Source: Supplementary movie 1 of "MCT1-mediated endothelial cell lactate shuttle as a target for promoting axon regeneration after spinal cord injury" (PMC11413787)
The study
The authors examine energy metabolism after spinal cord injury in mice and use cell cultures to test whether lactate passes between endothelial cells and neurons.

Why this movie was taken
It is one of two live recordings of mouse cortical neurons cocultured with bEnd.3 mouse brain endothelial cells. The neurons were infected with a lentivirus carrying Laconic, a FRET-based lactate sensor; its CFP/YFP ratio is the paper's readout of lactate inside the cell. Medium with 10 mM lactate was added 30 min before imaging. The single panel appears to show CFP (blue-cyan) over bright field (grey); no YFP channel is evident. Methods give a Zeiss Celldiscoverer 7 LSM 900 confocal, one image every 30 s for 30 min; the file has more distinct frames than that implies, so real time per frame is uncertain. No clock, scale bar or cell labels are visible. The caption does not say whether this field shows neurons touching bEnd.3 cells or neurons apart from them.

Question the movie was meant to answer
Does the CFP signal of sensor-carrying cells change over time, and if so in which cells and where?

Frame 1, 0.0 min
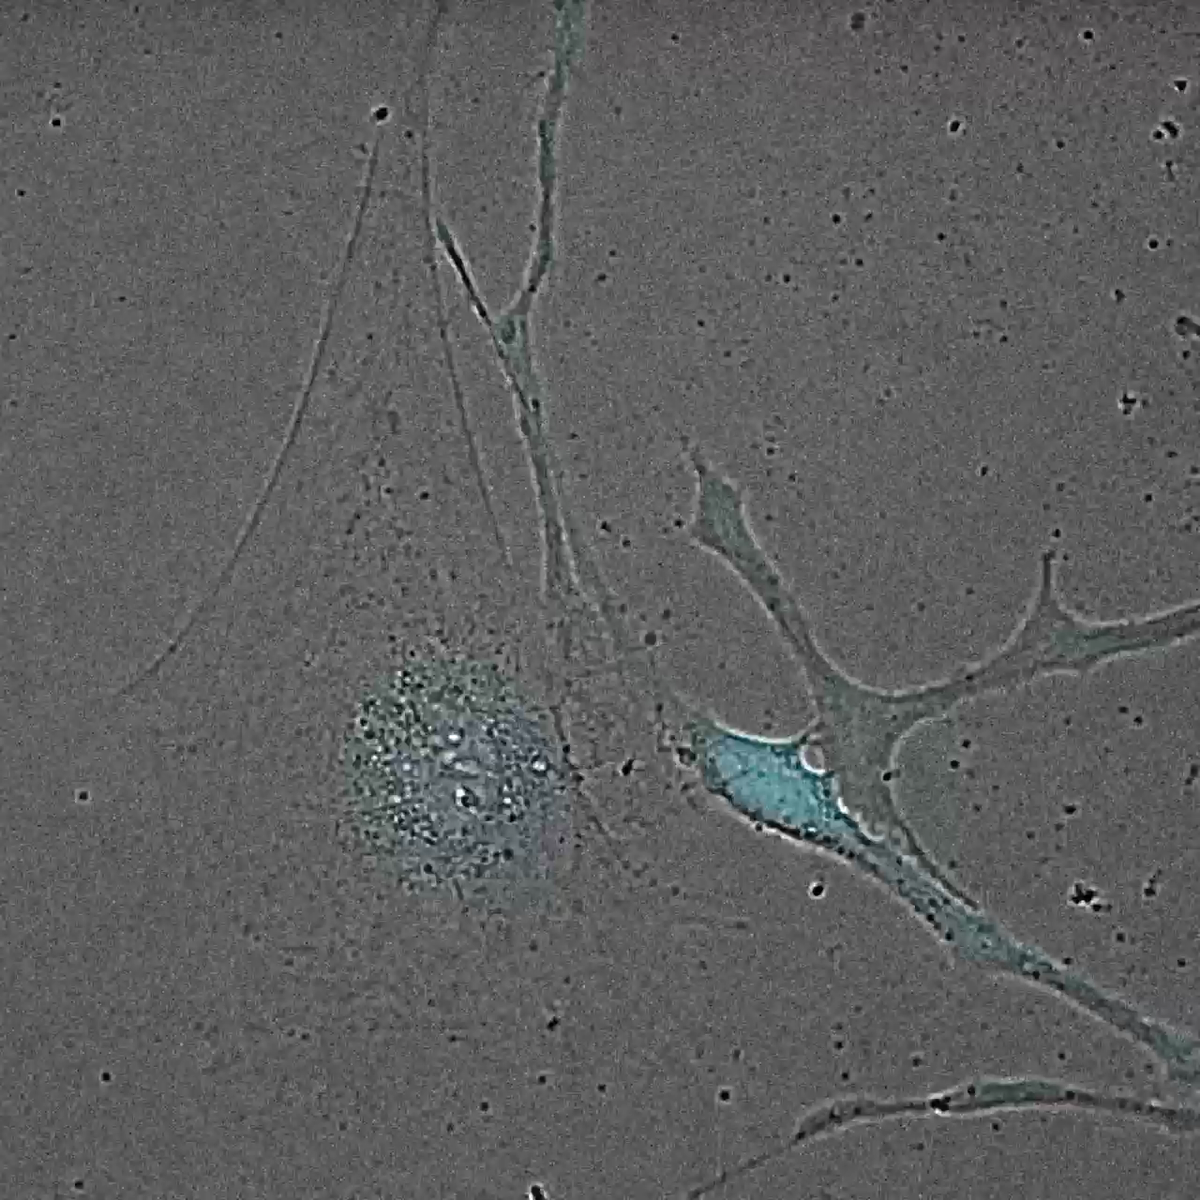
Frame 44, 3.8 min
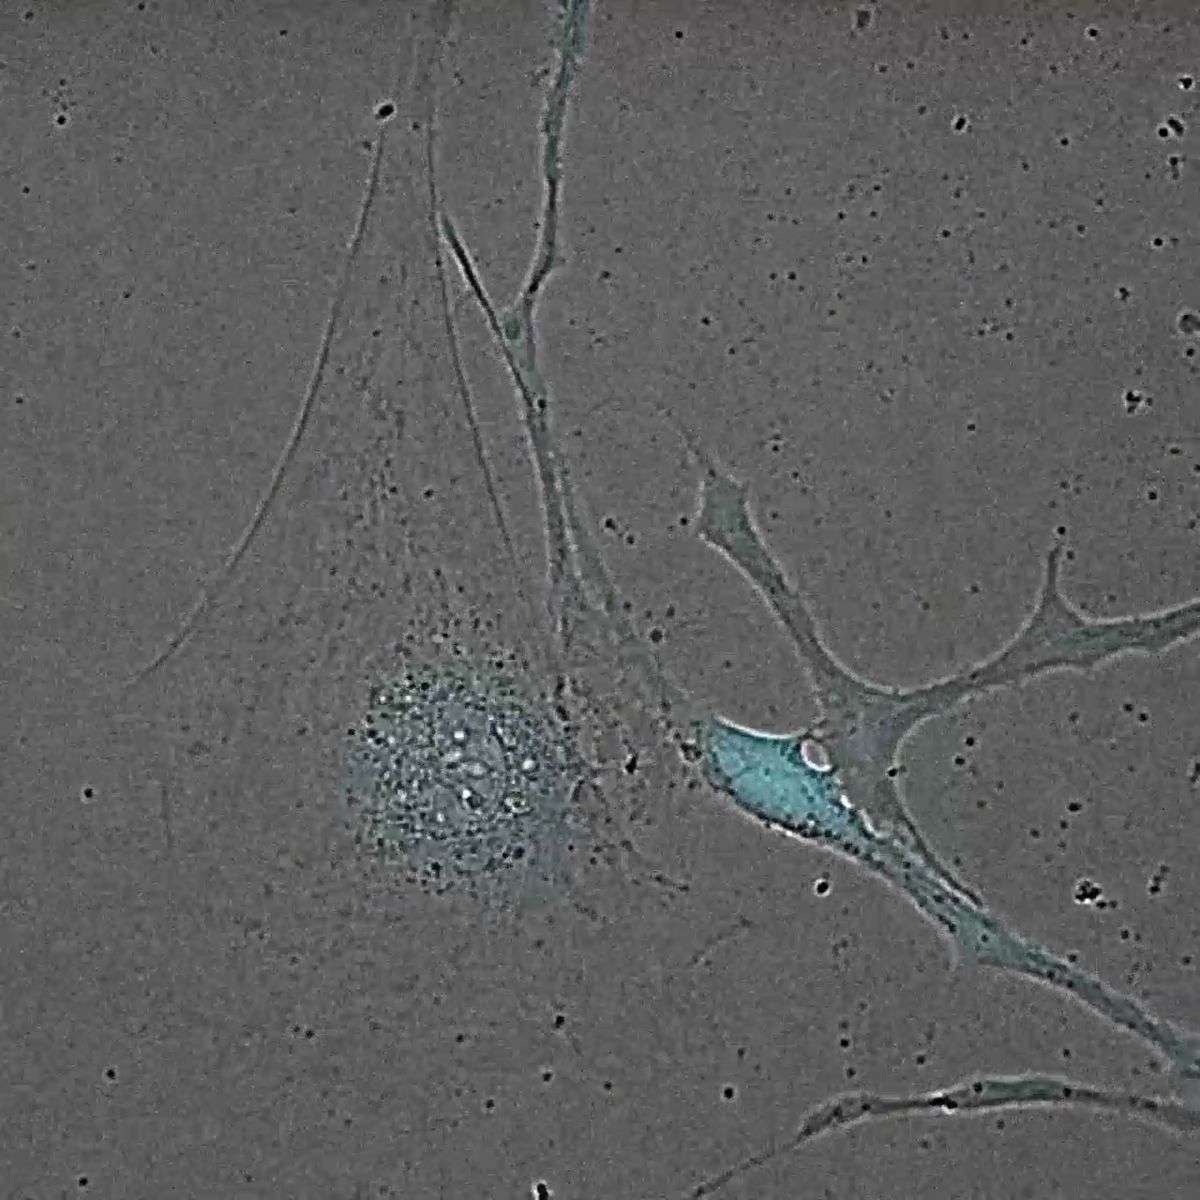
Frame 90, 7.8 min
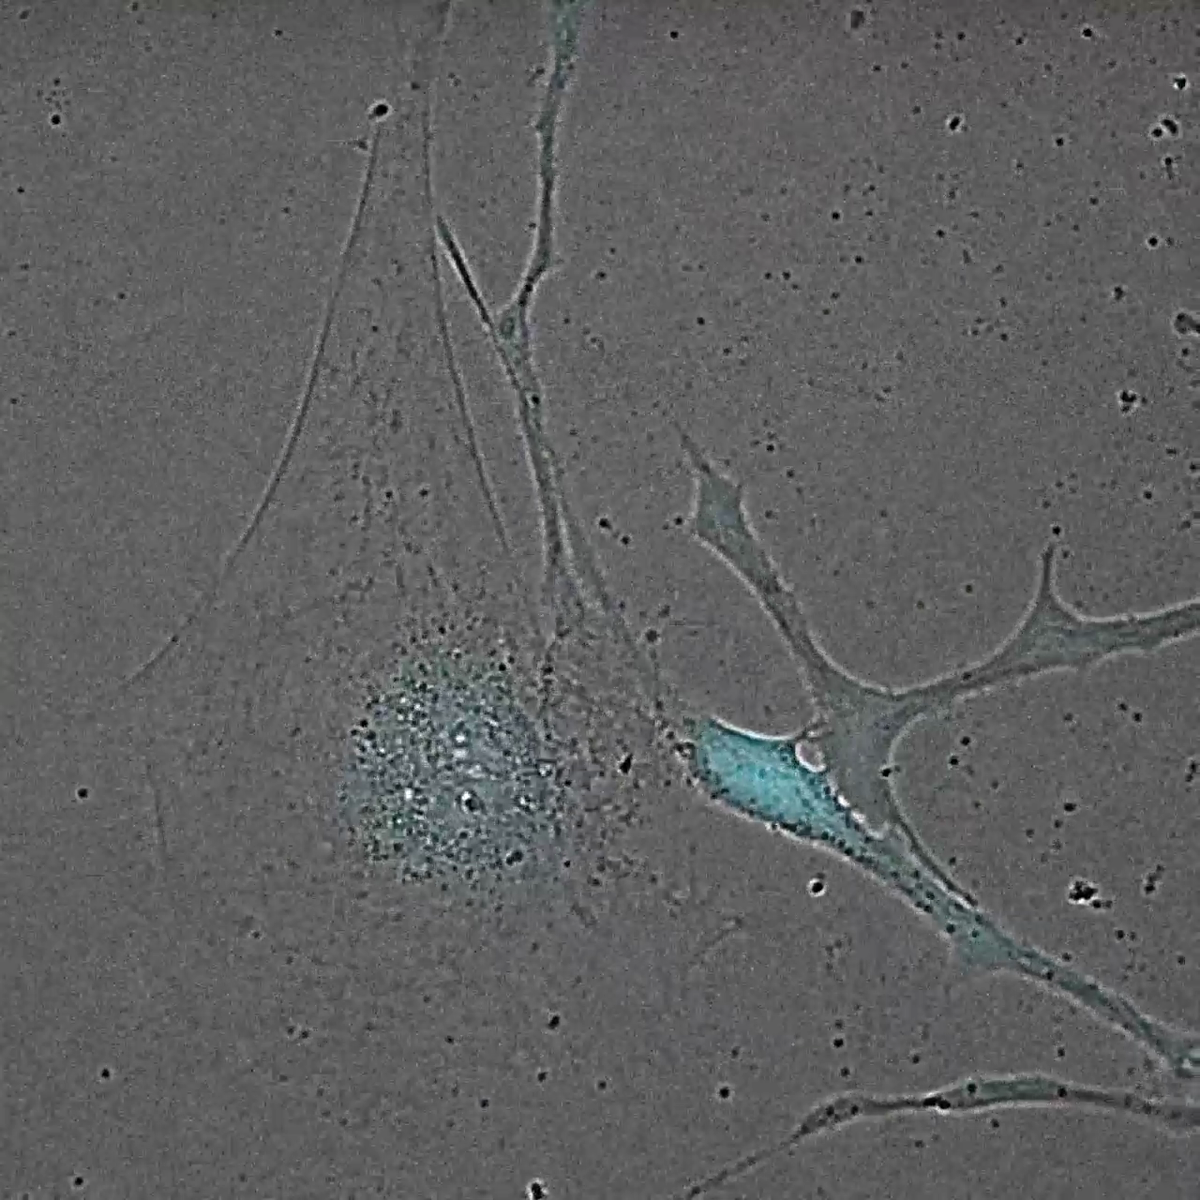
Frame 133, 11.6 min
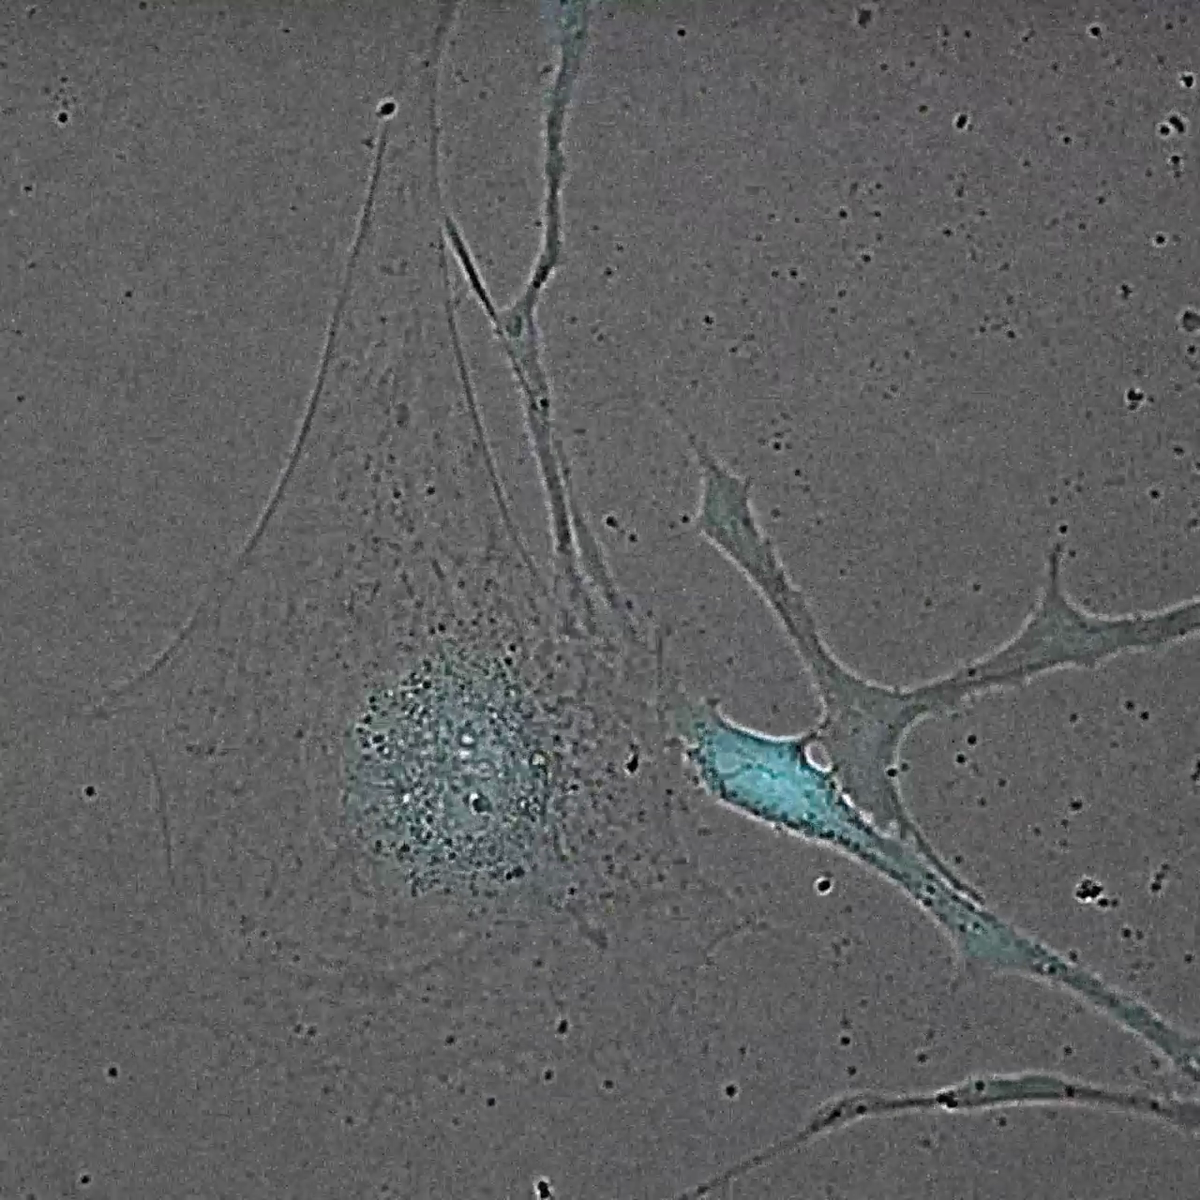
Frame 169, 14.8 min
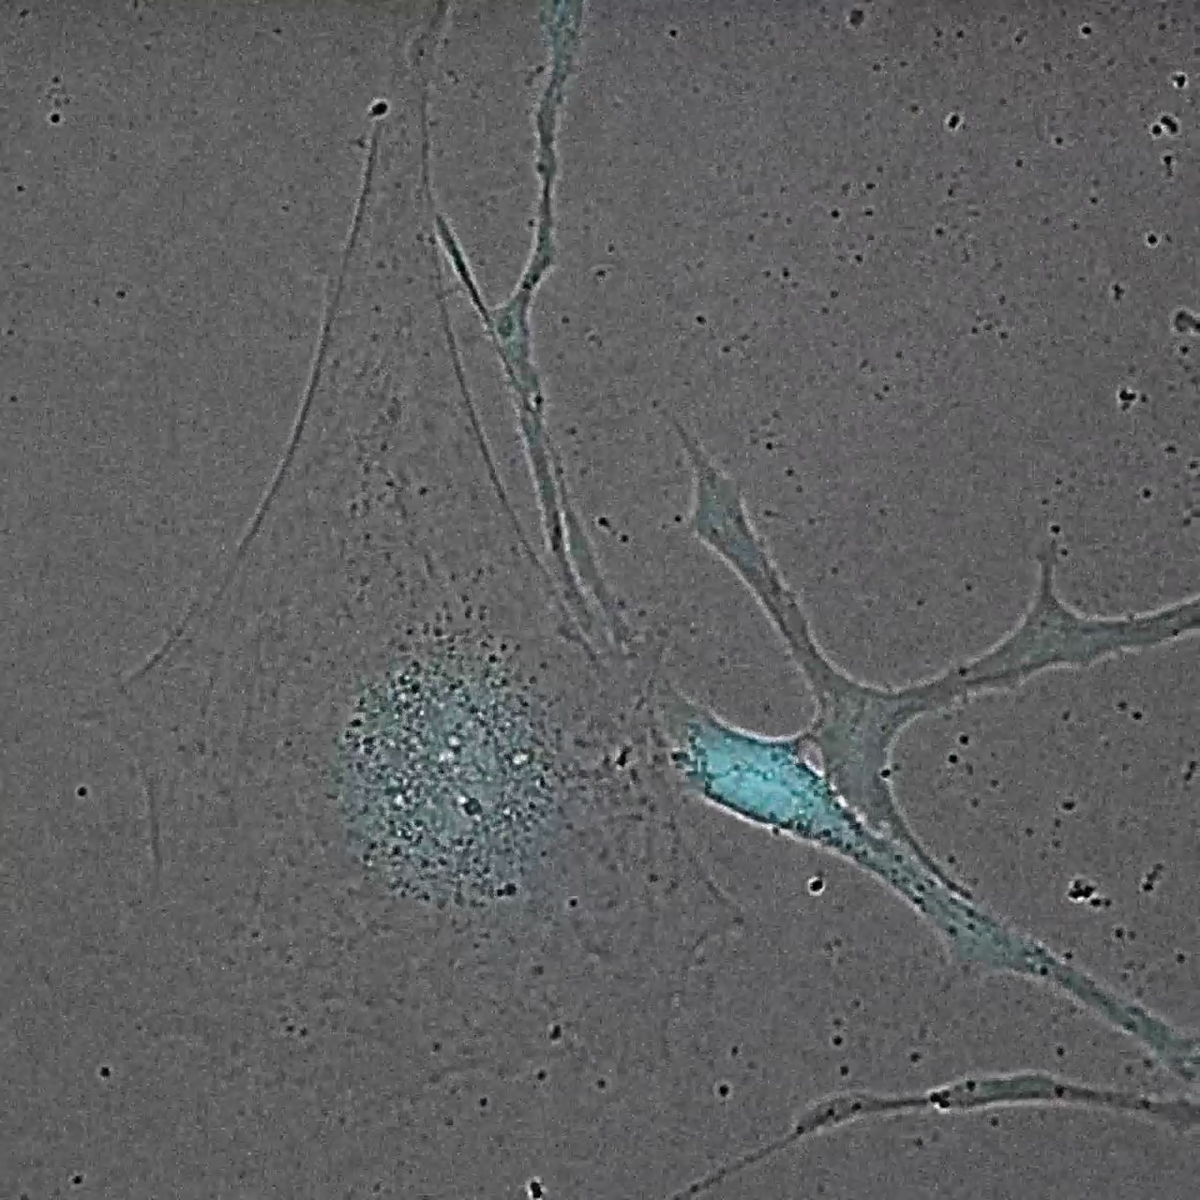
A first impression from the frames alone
CFP rises more than lactate binding to Laconic should allow. My notes put the displayed soma CFP about 77% above its start at the end, still climbing an hour after lactate was added. Established: full lactate binding changed Laconic's ratio by about 19% in solution and about twice that in HEK293 cells (PMC3582500), and 10 mM lactate should leave little response range. Inference: a large non-lactate part is likely, such as acceptor bleaching, a deeper soma, sensor cleavage that frees CFP, or display scaling. Acceptor bleaching would raise a CFP/YFP ratio and look like lactate uptake. The display may not be linear, so the size of the mismatch is uncertain.

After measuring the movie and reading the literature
Lactate-sensor glow brightens more than lactate should allow
In the one cell that the paper uses to show a neuron taking up lactate, the cyan sensor light climbs by about three quarters in half an hour as displayed, more than the sensor's published response to lactate, but without the yellow channel or raw intensities the movie cannot show whether bleaching, cell rounding, display settings or lactate caused it.

What is untested comes first. Nothing here separates lactate from bleaching, cell shape or display settings, because the movie has no yellow channel, no raw intensities and no usable control. What follows concerns one cell body in one movie.

That soma does brighten as the first reader said. Over 57 distinct images, its displayed cyan excess rises 1.7 to 1.8-fold whichever mask is used, almost linearly and without a plateau. Nothing is clipped and bright-field focus holds.

Could lactate do this? Laconic's authors used 38% as the full ratio range in cells, half that in solution. Donor light alone should change less, and after 30 min in 10 mM lactate most of the range should be used (inference). The rise is too large and too steady for binding alone if the display is linear. It may not be: a black level at half the starting signal would double the apparent gain. The paper's own curve rises about 49%, less than the movie but above 38%.

Seven of nine structures brighten more than 1.6-fold, including a separate flat cell; two, the mid neurite and the pale right process, hardly change (all but the soma are dim and compression-limited). The soma shortens 12% and widens 8%. Uneven gain favours shape or optical section; spread to other cells favours acceptor loss or a shared imaging change. Donor brightening through acceptor bleaching is documented in tandem proteins. Against it, 76% would need high FRET efficiency and near-total acceptor loss, and Laconic's ratio was reported to resist bleaching.

The control movie is weak evidence in both directions. In its first four minutes, with focus changed only slightly, 9 of 9 cells brighten 1.06 to 1.32-fold, against 1.09 for the main soma; but the main movie's disc falls 3% in that window, and early focus drift may contribute. All nine then end at 43-69% of their start as bright-field contrast reverses, a reversal also visible in Fig S1G.

The rise is published as lactate transfer (Fig 2H-I). Static images with alpha-CHCA support transporter dependence in other cultures (Figs 4H, 5B, S4E), which counts for lactate, though the dose curves also exceed Laconic's range. The mismatch is not discussed in the passages read.

Verdict: observation confirmed; a large non-lactate part is plausible, about 60%, cause unproven. The failure mode is known.

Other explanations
Shares of being the main cause, summing to 100%.
(a) Acceptor bleaching/donor dequenching, 30%. For: steady rise; CFP rises with acceptor loss in tandem fusions during ratiometric imaging; 7 of 9 structures rise; 9 of 9 no-contact cells rise early. Against: 2 of 9 structures x1.05-1.17; disc lags; 76% needs FRET efficiency of at least 0.43 with total acceptor loss (arithmetic, 1/(1-E)); bleaching-resistant ratio in PMC3582500.
(b) Soma compaction or small change of optical section, 25%. For: long axis -12%, short axis +8%; uneven gain along one cell (soma 1.76, mid neurite 1.17). Against: debris focus constant; area unchanged; does not by itself explain the separate upper neurite.
(c) Display offset or gamma inflating a modest real change, 25%. For: +49% in the paper's plot versus +76-87% here. Against: one linear offset does not map plot onto movie (10 min predicted x1.20, measured x1.34; inference); the plotted region may differ.
(d) Lactate uptake as the whole cause, 15%. For: a real sustained rise; alpha-CHCA lowers static CFP/YFP (Fig 4H, 5B, S4E). Against: size, no plateau, spread to other structures, no usable control movie.
(e) CFP photoactivation, sensor cleavage or pH, 5%. Photoactivation reported as 5-15% and not seen for TFP, Laconic's donor family. Cleavage and pH untested here.

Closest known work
Nearest: PMC5607329 (opened): tandem mTurquoise2-acceptor fusions under ratiometric imaging show a CFP-channel increase with acceptor loss, attributed to acceptor bleaching. Same direction of signal; differs in sensor, and both channels were recorded.
PMC3582500 (opened): same sensor; 38% ratio range in HEK293 cells, about half in vitro; reports a ratio insensitive to photobleaching in a strongly lit cell, which counts against (a). Other cells, both channels.
PMC3072413 (opened): 5-15% CFP/Cerulean gain under YFP light, not TFP.
PMC4542544 (opened): YFP/CFP recombination in lentiviral sensors can leave donor-only or acceptor-only cells; about baseline, not a 30 min rise.
PMC13319024 (abstract only): Laconic changes of 0.3-4.1% in astrocytes.
No correction to PMC11413787 found.
What is left as new: only that this particular published lactate-transfer trace exceeds the sensor's calibrated range and lacks a focus-stable control.

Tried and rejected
Clipping: none. Repeated frames: rise persists on one image per time point. Large focus drift in the main movie: debris contrast constant while the test detects Movie 2's drift; a sub-depth-of-field shift is not excluded. Segmentation: three definitions agree at x1.7-1.8. Pure global gain: 2 of 9 structures do not follow, though dim ones are codec-limited. One display offset linking Fig 2I to the movie: does not fit. Fixed-point neurite boxes rejected because cells move; ridge maxima used. My first reading of Movie 2 as only 'dimming' was incomplete: a focus-near-steady window shows 9 of 9 rising. Raw intensity and gamma could not be recovered.

